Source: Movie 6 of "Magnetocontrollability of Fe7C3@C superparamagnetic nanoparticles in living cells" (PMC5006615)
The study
The authors load cultured human fibrosarcoma cells (HT1080) with carbon-coated iron carbide nanoparticles (Fe7C3@C, about 25 nm, superparamagnetic), place a small permanent magnet in the dish, and film how particles and cells behave, including when the cytoskeleton is disturbed.

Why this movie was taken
It tests the role of the cytoskeleton. The cells were treated with nocodazole (depolymerises microtubules) and cytochalasin D (disrupts actin filaments) together. Single-panel greyscale transmitted-light view, probably phase contrast; no fluorescent marker. The edge of the magnet (NdFeB, 5 mm cube, 0.15 T near its surface) is in the upper part of the frame. For live imaging, cells were generally incubated with particles for 24 h and kept at 37 °C. 61 frames; the study used 1 min or 10 min intervals, and which applies here is not stated. When the drugs and magnet were added relative to the first frame is also not stated. No clock or scale bar.

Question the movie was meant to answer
With microtubules and actin both disrupted, do particles or cells change position, shape or attachment over time near the magnet, and if so how?

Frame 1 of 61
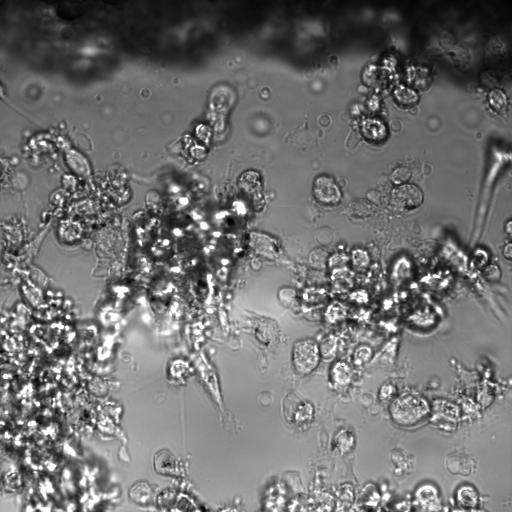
These are HT1080 fibrosarcoma cells, which normally lie flat and crawl: actin pushes the front edge forward and tensions the adhesions, while microtubules keep the cell elongated and carry endocytosed cargo toward the nucleus. Nanoparticles taken up over 24 h would be expected to sit in endosomes and lysosomes, held in place by both networks. With nocodazole and cytochalasin D removing that scaffold, the experiment asks whether the magnet's pull can now shift the vesicles, deform the cells or peel them off the dish.

The culture already looks like one whose cytoskeleton and adhesion are failing. Most cells have rounded up, many are granular or carry small blebs, and they have gathered into piled clumps. A few still hold a tapered, spindle shape, such as the one pointing away from the magnet below the central clump, so some attachment and shape persist. Fine threads and faint, flattened remnants beside rounded cells are probably retraction fibres and dying or thinly spread cells. The dark material in the central clump could be particle aggregates, but thick, overlapping cells would also look dark.

Drug action probably explains the rounding, though particle load, crowding or poor health could contribute. One frame cannot show any magnetic pull.

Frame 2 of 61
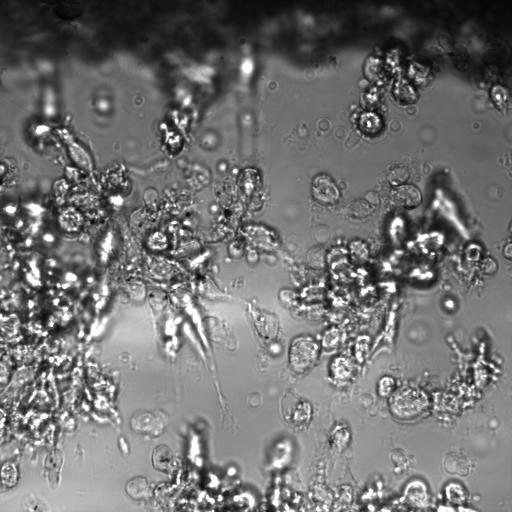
The loosely held cells are giving way and being drawn toward the magnet, while firmly attached neighbours stay put. The largest change is in the left-hand mass, which has lifted and pushed a thick raised front magnet-ward until it lies alongside the cells there. The spindle cell below the central clump shows the same yielding on a small scale: its far tip stays anchored while its body shifts magnet-ward, stretching the rear into a long, thin tether. Much of the dark central clump has cleared, exposing flatter cells beneath, so it was largely a raised, weakly attached pile; where it went is not visible. Behind everything, the tapered tips of another raised cluster now enter at the far edge of the field.

Isolated rounded cells farther right barely moved, which argues against stage drift or uniform flow. The magnet probably pulls on particle-filled vesicles or surface-bound aggregates, and cells without an intact actin cortex yield until their remaining adhesions hold them. Local flow could contribute, but active contraction is less likely with actin disrupted.

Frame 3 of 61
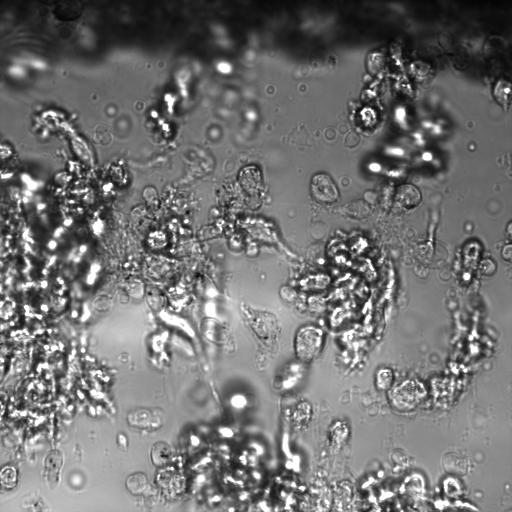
Whole groups of cells are now coming off the dish and travelling together toward the magnet, so cell–cell cohesion seems to be outlasting attachment to the substrate. The raised mass beside the right-central clump is gone, and a similar out-of-focus mass now lies closer to the magnet, just below the rounded cells there. It is probably the same group, though the gap between frames prevents certainty. The clump left behind is more compact, and its tapered strand no longer reaches down to a foot but lies curved against the clump, as if an attachment had released.

The paired spindle cells have become shorter and bent, while a thin rear tether persists. Partial release or slackening fits better than continued stretching. The raised cluster whose tips had just entered behind them has now advanced well into the field as one thick mass.

Flat and isolated rounded cells hardly moved, so adhesion still decides who yields. Particle-laden cells pulled magnetically remain the likeliest cause, but local flow could also carry loosened clusters.

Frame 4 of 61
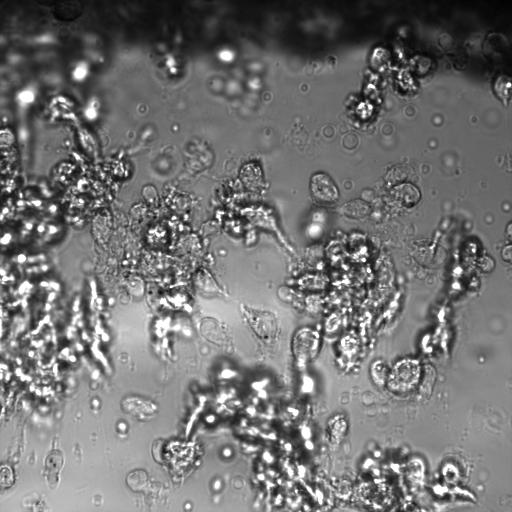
Detachment is now spreading through the culture in batches, with loosened cells leaving as linked strings and sheets. The raised cluster at the bottom has advanced toward the magnet and fanned out, and one strand still ties it to a rounded cell behind, so cell–cell links or membrane tethers transmit the pull to cells that remain stuck. The large mass at the left has split: a raised part sits nearer the magnet across a new gap, while those left behind are drawn into spikes along the pull axis.

The raised group below the magnet-side rounded cells has gone, probably to the magnet, though its arrival was not seen. The spindle pair's long rear tether is no longer visible and its cells are compact, which suggests that the anchor failed.

Several flat or singly rounded cells lie almost where they were, so the pull acts selectively. Differences in particle load, adhesion or height above the dish could each explain this.

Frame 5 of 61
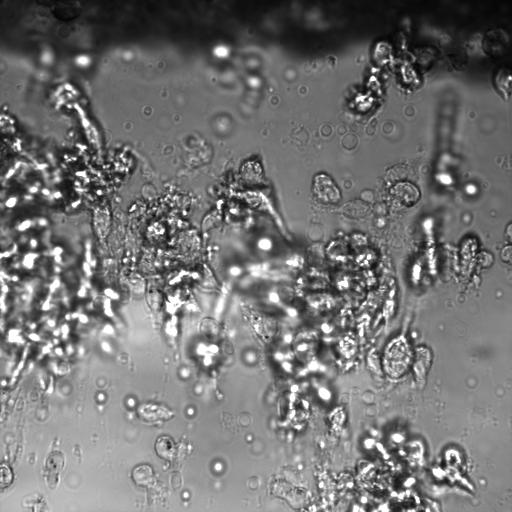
The pull is now breaking cell-to-cell links as well as substrate attachments. The string of cells at the right has come apart: one raised segment lies closer to the magnet, with an out-of-focus column farther ahead that is probably its leading part, while a few cells remain behind. The largest rounded cell at its base has become egg-shaped, its magnet-side pole drawn into a thin tether. Plasma membrane poorly supported by cortical actin could yield this way, though residual cortex may remain.

The bottom cluster has lifted away and now spreads over the central cells, its strand to the rounded cell behind lost and a few cells and faint remnants exposed in its wake. It may be snagging on the attached clump.

The flat tapered cell in its path stayed put, and its two dark intracellular spots kept their places. If these are particle-filled vesicles, they are not visibly sliding magnet-ward here, so whole-cell detachment dominates. Flow could still help carry loosened cells.

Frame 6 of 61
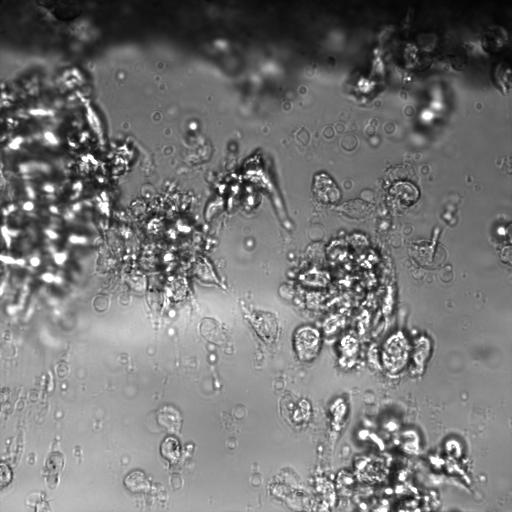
The detachment wave has reached the large left-hand mass: its rear portion, spiked and partly held back before, has come free and closed up behind the leading part as one raised, out-of-focus body. Faint outlines elongated along the pull axis remain in its wake, probably flattened cells or membrane left where adhesions outlasted the cells' links to the mass.

The cluster over the central cells was snagged only briefly, if at all. It is gone, and a blurred group now at the magnet's edge may be its remains. The attached cells it uncovered form an arch pulled magnet-ward, its long rear leg still ending in a foot, so a few adhesions can bear the load.

At the right, the raised strand has left a flat cell carrying a needle-like thread. The egg-shaped cell and the new bottom cluster hardly advanced, and the flat tapered cell stayed attached. This uneven release favours differences in adhesion and particle load over uniform flow, though local flow remains possible.

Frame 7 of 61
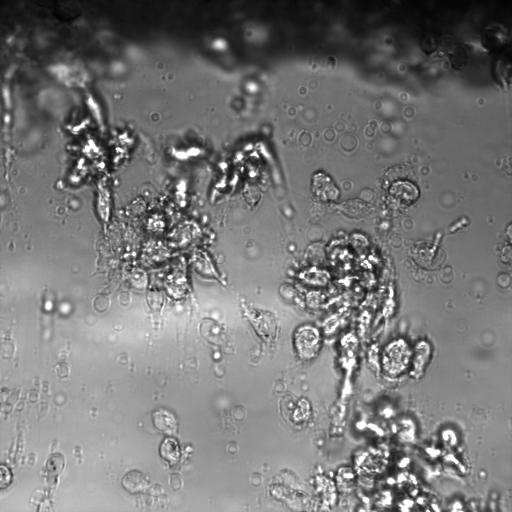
The large left-hand mass has finally broken away, probably to the magnet, leaving the cells whose attachments outlasted its pull. Those survivors form a chain: one spindle cell on the magnet side, a compact knot, then a spindle cell the mass had covered, whose thin rear end runs back to the attached clump. The knot's alignment suggests that a few adhesions and cell–cell links now carry the load in series. A second, beaded strand at the far left runs along the same axis.

The rounded cells near the magnet on the right, which kept their places through the first frames and were only partly drawn in one frame ago, are now gone, so even cells that first resisted have been pulled in.

The next layer is already lifting. A raised piece has appeared just magnet-ward of the attached clump, with a bright column between them that is probably its remaining link. The arch has been drawn out and its long leg's foot has shifted slightly, so that anchor may be creeping or peeling. Farther right, the tapered cell behind the central clump has become a long strand reaching the clump's base.

The flat tapered cell and single rounded cells again nearly held position, supporting selective yielding over general flow.

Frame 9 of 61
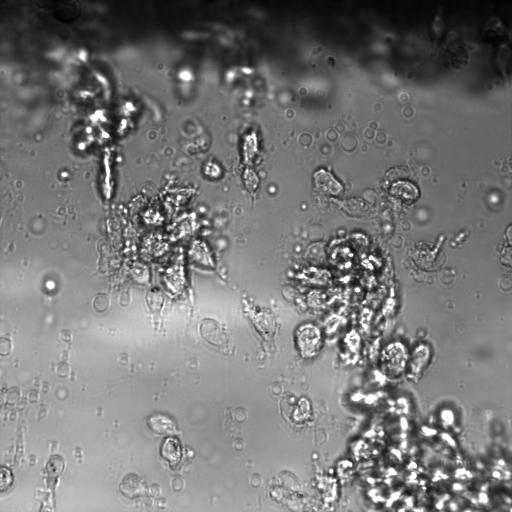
The last anchors of the arch have failed one after another. Its long leg lost its foot first and swung free as the arch moved magnet-ward, supporting the earlier suspicion that this anchor was peeling. The arch then broke away, and a blurred group at the magnet's edge is probably its leading part. It left a rounded cell and a two-cell column with a short rear thread, so separation ran between cells as well as at the dish.

The raised piece and bright column beside the left attached clump left together, uncovering a faint flat cell. The left chain crept forward more slowly, its rear spindle still trailing a thread to the clump. Behind the right-central clump, the long strand lost its far end and shortened into a compact base, probably by passive membrane recoil, though residual contractility could help.

A larger cell mass is arriving from behind and now reaches the rounded cells there, which hold. The flat tapered cell, so far nearly fixed, has begun to yield: its two dark spots have edged magnet-ward, the leading one slightly more, while its rear foot keeps its place. If the spots are particle-filled vesicles, they are moving largely with the stretching cell body rather than clearly sliding through it.

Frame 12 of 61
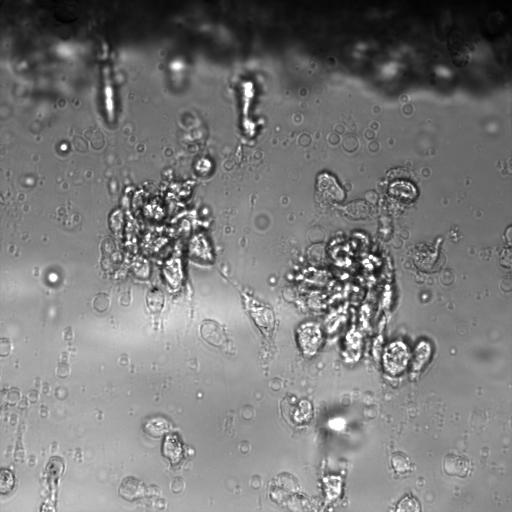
The largest release so far crossed the field within a few frames. The arriving mass extended a raised column past the rounded cells behind the right-central clump, then vanished as bulky material appeared along the nearby magnet edge, probably the same cells collecting there. Those rounded cells barely moved and flat cells remained in the wake, so strong attachments survived both the pull and any drag from passing cells. Another raised piece now lifts farther back, with a stretched cell behind it.

The left chain held, then failed abruptly: its knot disappeared toward the magnet and its rear spindle followed, losing the thread to the clump. The two-cell column advanced more gradually, becoming compact and leaving a small tapered remnant, which fits adhesions peeling one by one.

The flat tapered cell keeps creeping forward over its fixed rear foot and has narrowed into a spindle with a taut-looking thread toward the left clump. Its edges are probably detaching under tension or passively recoiling, although residual contractility remains possible.

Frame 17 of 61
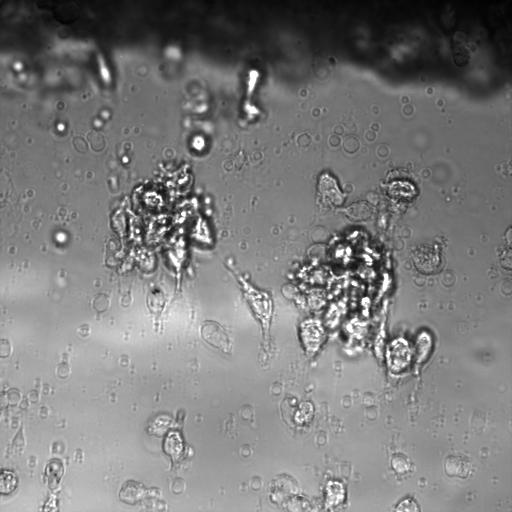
The system has shifted from mass release to slow yielding, with the remaining attached cells creeping magnet-ward while their rear adhesions hold. Only one fast release stands out: the raised piece left at once, and a blurred body just past the right-central clump two frames later, then gone, was probably the same piece. The stretched cell it left behind became compact, consistent with passive recoil once the load was lost.

Both clumps have inched magnet-ward as cohesive bodies. Cells along their rear edges, including a once firmly held rounded cell, now taper into threads. Such tethers suggest that membrane and surviving adhesions carry the load where little actin cortex resists. The lone rounded cell ahead of the left clump also advances steadily, probably still partly held.

The narrowed spindle has moved the same way, lengthening its rear while its front process ends in a knob clear of the left clump. Pull on internalised particles may therefore suffice without a link to that clump. Flat cells nearby barely move, again arguing against uniform flow.

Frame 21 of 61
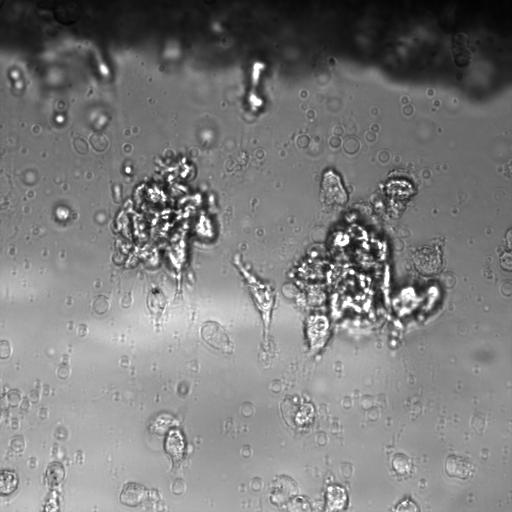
The right-hand clump is now failing from its rear, as its raised part slides magnet-ward past a lower flank that stays almost in place. The two rounded cells behind it creep at first, then advance quickly over the last two frames, leaving a short beaded strand consistent with a failed tether. Another rear cell remains tethered and tapers further. At the clump's front, the thin flat cell crumples into a compact mass and its magnet-side neighbour loses their link, so it was probably pushed or had let go.

The lone rounded cell ahead of the left clump inched along, then vanished in the last frame, probably released and carried away. The left clump barely advanced, while the spindle kept up a slow, steady creep; the rear tethers of both still hold.

Behind them, a dark stalk on one of a pair of cells has separated as a small body that drifts steadily magnet-ward while its parent hardly moves. It may be a particle-rich membrane fragment, suggesting that the pull can tear off part of a cell whose body remains attached.

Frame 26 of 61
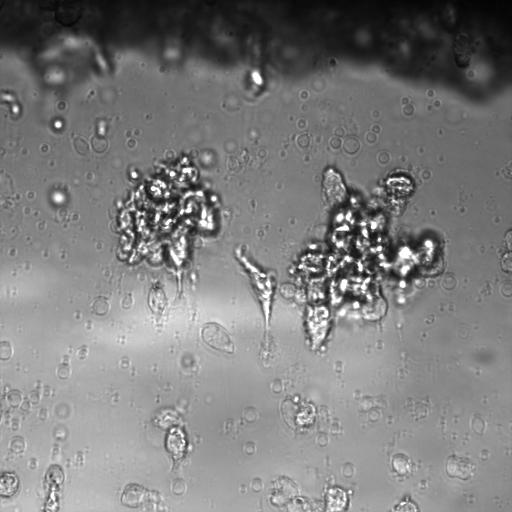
The right-hand clump is shearing over its own attached base: its raised part creeps steadily magnet-ward until its front meets the flat cell ahead, uncovering a smooth, rounded cell at its rear. Links among the upper cells therefore outlast their grip on those below. The tapered cell on the lower flank still holds the dish, its rear tip only slightly drawn in.

The two rounded cells at the clump's side kept moving fast at first, then slowed as they slid over a granular flat cell and trailed their beads. The covered cell may have snagged them, or the clump's attachments may now restrain them.

The left clump barely moves. The spindle cell creeps forward while its rear foot stays fixed, so its tether lengthens and probably flows or unfolds as membrane with little cortical support. The small body shed behind them keeps drifting magnet-ward, more blurred and probably off the dish, while its presumed parent stays put; this supports selective pull on a particle-rich fragment, though slow flow remains possible.

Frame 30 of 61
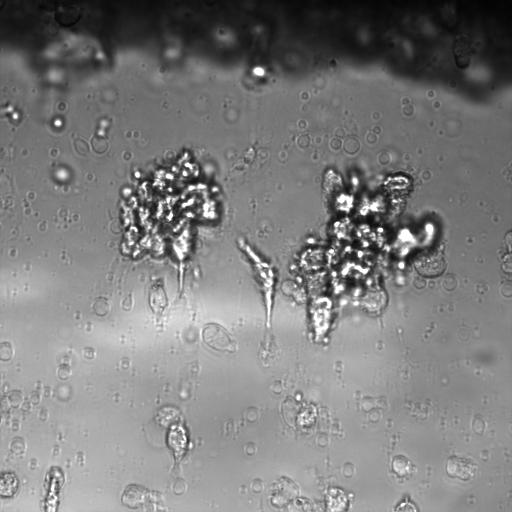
The remaining cells are now in slow creep, with no large release in this interval, which suggests that the pull is nearly balanced by surviving adhesions and cell–cell links. The right-hand clump keeps shearing: its raised cells slide forward over the flat cell at its front, and the smooth cell uncovered at its rear is being drawn toward them. That cell probably still grips the dish while one link carries load. The tapered flank cell has drawn in its rear tip only a little.

The rounded pair at the clump's side has edged forward and exposed the granular flat cell, which stayed put, so any snag on it slowed them but did not stop them.

The left clump inches magnet-ward and its rear thread lengthens, as does the spindle's tether above its fixed foot. Between the clumps and the magnet, a faint flat remnant has drawn out along the pull axis. The shed body still drifts the same way, and a second, smaller body has now come away from the same pair of cells and follows it. The presumed parent has itself begun to creep, while nearby flat cells barely move, so selective pull remains likelier than general flow.

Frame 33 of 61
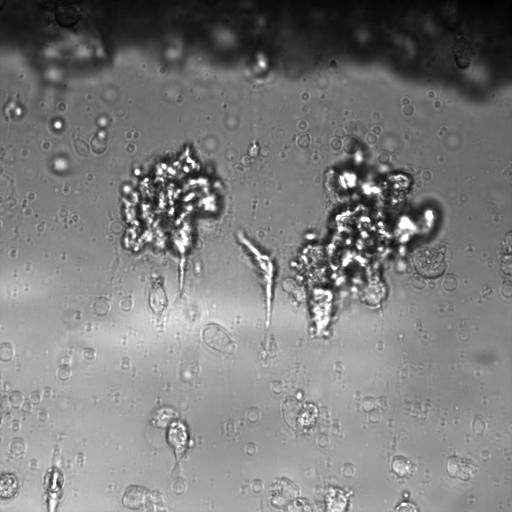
The right-hand clump is now yielding at its leading edge as well as its rear. Its raised front pushes a blurred knob out past the flat cells it had been sliding over, in steps over successive frames rather than a sudden jump. Those flat cells stay in place and become more covered. The knob is probably a particle-rich upper cell held back by links to cells behind it. The smooth rear cell inches after the mass, still trailing a thread, while the granular flat cell beside the rounded pair remains attached.

The left clump and spindle also creep forward over fixed rear anchors. Their tethers lengthen and the spindle's body slims, suggesting that cell-body material is feeding the stretched region. The faint remnant nearer the magnet gathers into a small compact body at its leading end. Far behind, a tapered strand of cell material has been sliding over a rounded cell whose dark spots it now hides, and a thin process emerges on the magnet side in the last frame. Two layers are probably parting there too, with the upper one drawn out.

Both small bodies shed by the attached pair keep drifting magnet-ward past stationary flat cells, and the presumed parent creeps after them over a lengthening tail.

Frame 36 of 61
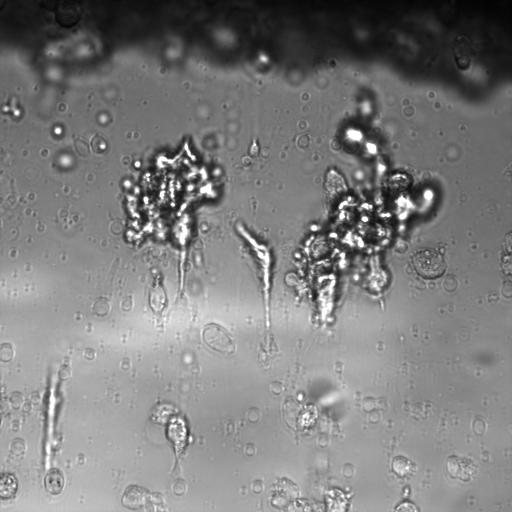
The leading upper cells of the right-hand clump are pulling out of it as a column. Their forward creep is quick between the last two frames, and one narrow strand now joins the blurred column to the clump. Links among the upper cells are therefore stretching and thinning out of focus above the dish. The flat cell beneath is uncovered again and stays put with a tapered magnet-ward tip, while the smooth rear cell's neck lengthens as the mass creeps away from it.

Far behind, the strand lying over the rounded cell crept for two frames, then abruptly pulled out into a long, raised strand, uncovering that cell again with two dark spots inside. An overlying cell is therefore probably peeling off an attached one, which keeps its place.

A blurred, probably floating cell enters from the rear and travels steadily magnet-ward past an attached pair, which does not move. The left clump and spindle creep on, the spindle's foot still fixed, so adhesion still sets who yields, though slow flow could help carry loose cells.

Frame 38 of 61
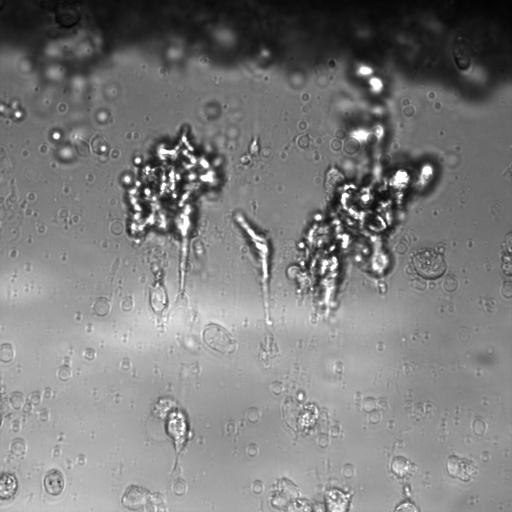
The right-hand clump is paying out its upper cells toward the magnet. The leading column advances faster in the second step, and its two front bodies reach the magnet edge. Behind them a thin strand still leads toward the clump, though its continuity is uncertain. The clump's side arm also swings magnet-ward, so more upper cells are loosening. A second blurred body beside the column may be the floating cell, last seen passing the clump's rear.

Rear anchorage is weakening too. The smooth cell lurches forward behind the departing column and its trailing thread shortens to a stub, while the tapered flank cell narrows and draws in its rear. The spindle's tether now carries a small bead just above its old foot, but a faint, slightly curved link still runs from there to the foot, so the membrane has thinned rather than parted.

Far behind, the raised strand tore free, appeared once as a blurred column well toward the magnet, then was gone. The rounded cell it had covered did not move, so the split ran between two cells. The left clump creeps forward over its rear thread.

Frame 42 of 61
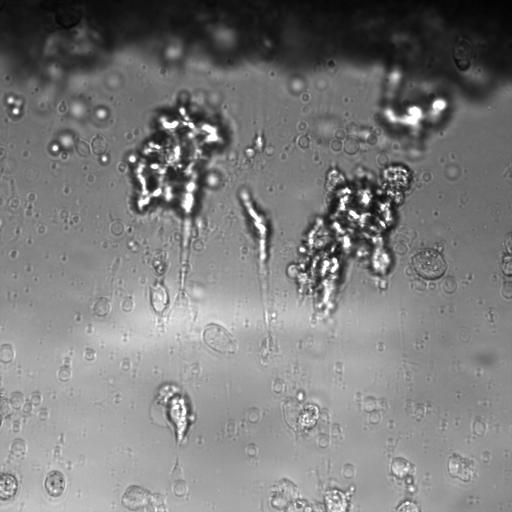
The right-hand clump is shedding its upper cells through failing cell–cell links, while its attached base holds. The strand trailing from the leading column now runs to the base of the side arm, so the two probably move as one linked unit. The arm crept magnet-ward for three frames, gradually uncovering a rounded, granular cell, then broke away and was close to the magnet in the next. The uncovered cell stayed with the clump, so the break ran between upper and lower cells. The clump body and its smooth rear cell hardly moved throughout, even before the arm left. The departing cells had probably carried much of the pull, perhaps through a heavier particle load, but firmer adhesion of those left behind could also hold them.

The left clump moves faster than before as one body, its rear thread lengthening from a fixed foot. The spindle also speeds up, its faint tether still reaching the narrowed remnant at its old foot.

Well behind the left clump, the cell that earlier shed small bodies and its blebbed companion are quickening too, after a long, barely perceptible creep, and its rear thins to a thread. Nearby flat cells stay put. This gradual speeding-up far from the magnet fits adhesions failing progressively better than nearness to the magnet alone.

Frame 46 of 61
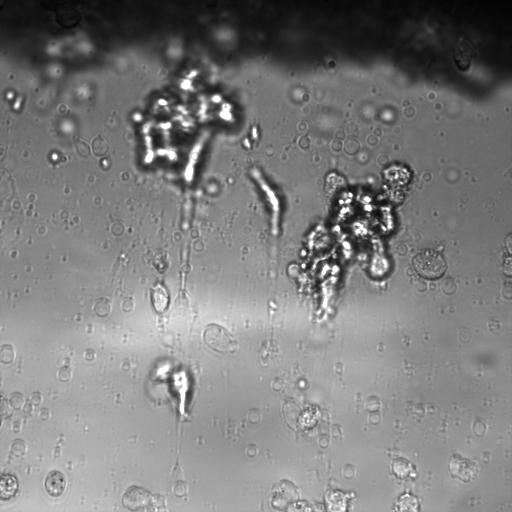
The left clump is now yielding as one raised, cohesive body, and its surviving rear attachment is being drawn out. Its front nears the magnet's shadow and its rear shifts forward in every frame, while the old foot stays fixed and the tether lengthens. The rear cell stands out as a slanted rod in line with that tether, so it probably carries much of the load as its neighbours advance. By the last frame the tether has thick and thin stretches, as if the membrane were starting to bead.

The spindle keeps pace, its tether thinner and fainter above the same foot, which fits membrane being paid out with little cortical support. Farther back, the cell with the blebbed companion also moves ahead in growing steps, lengthening its thread, and the companion blurs as if lifting off the dish.

The right clump, by contrast, still hardly moves, and its side arm slips out of sight at the magnet's edge by the next frame. This fits the idea that the departed cells carried much of its pull, though firmer adhesion could also hold it.

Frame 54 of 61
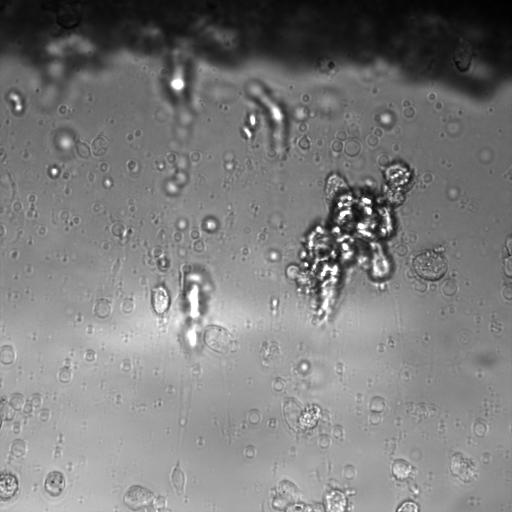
The left clump has completed its slow escape. Its cells slid into the magnet's shadow as one body over several frames, and the rod-like rear cell came last, so cell–cell links held while the rear attachment gave way. That cell's tether now hangs out of focus as a beaded strand with a kinked free end, while a short piece stays near the old foot. The membrane probably pearled and parted once it had been drawn too thin.

The spindle crept at first, then advanced more sharply and blurred, probably lifting off the dish as its rear link failed. Its foot remnant and a bead stayed behind.

Farther back, the cell with the blebbed companion made its largest jump just as its rear thread appeared with a beaded end short of the foot, so the thread probably parted there and the foot relaxed. The pair then slowed beside the left clump's old foot, perhaps snagged. The companion has swung from the cell's side to overlap its leading end, while the cell's knobbed rear shows as a separate bright spot behind a narrow waist.

The right clump and flat cells barely moved, so adhesion still opposes the pull, although flow could help carry lifted cells.

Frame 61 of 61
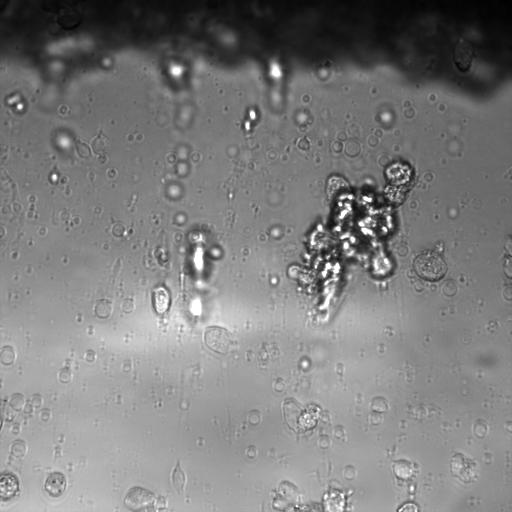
The last loosened cells are completing their transfer to the magnet, while the well-attached ones still hold. The spindle, kinked as it lifted, reached the magnet edge over three frames, swinging straight along the pull axis, and then stopped there. The cell and blebbed companion crept free of the left clump's old foot, so any snag was brief. Their leading bulk pulls ahead of the cell's rear knob and the waist between them lengthens slightly, so the cell body is probably being drawn out in its turn.

Small round bodies nearby drift in both directions meanwhile. Beads left from the spindle's tether first move magnet-ward, but a few others, perhaps shed vesicles with few particles, drift slowly away from the magnet while the pair advances beside them. A single steady flow is thus a poor explanation for the pair's advance; pull on a particle load fits better, although recirculating flow cannot be excluded.

The right clump barely changes, and a flat cell beside it at most extends a small magnet-ward tip. Overall, cells detached and stretched as a whole, with no clear sliding of dark spots toward the magnet inside attached cells. Without an untreated comparison here, the cytoskeleton's exact contribution remains inferred.

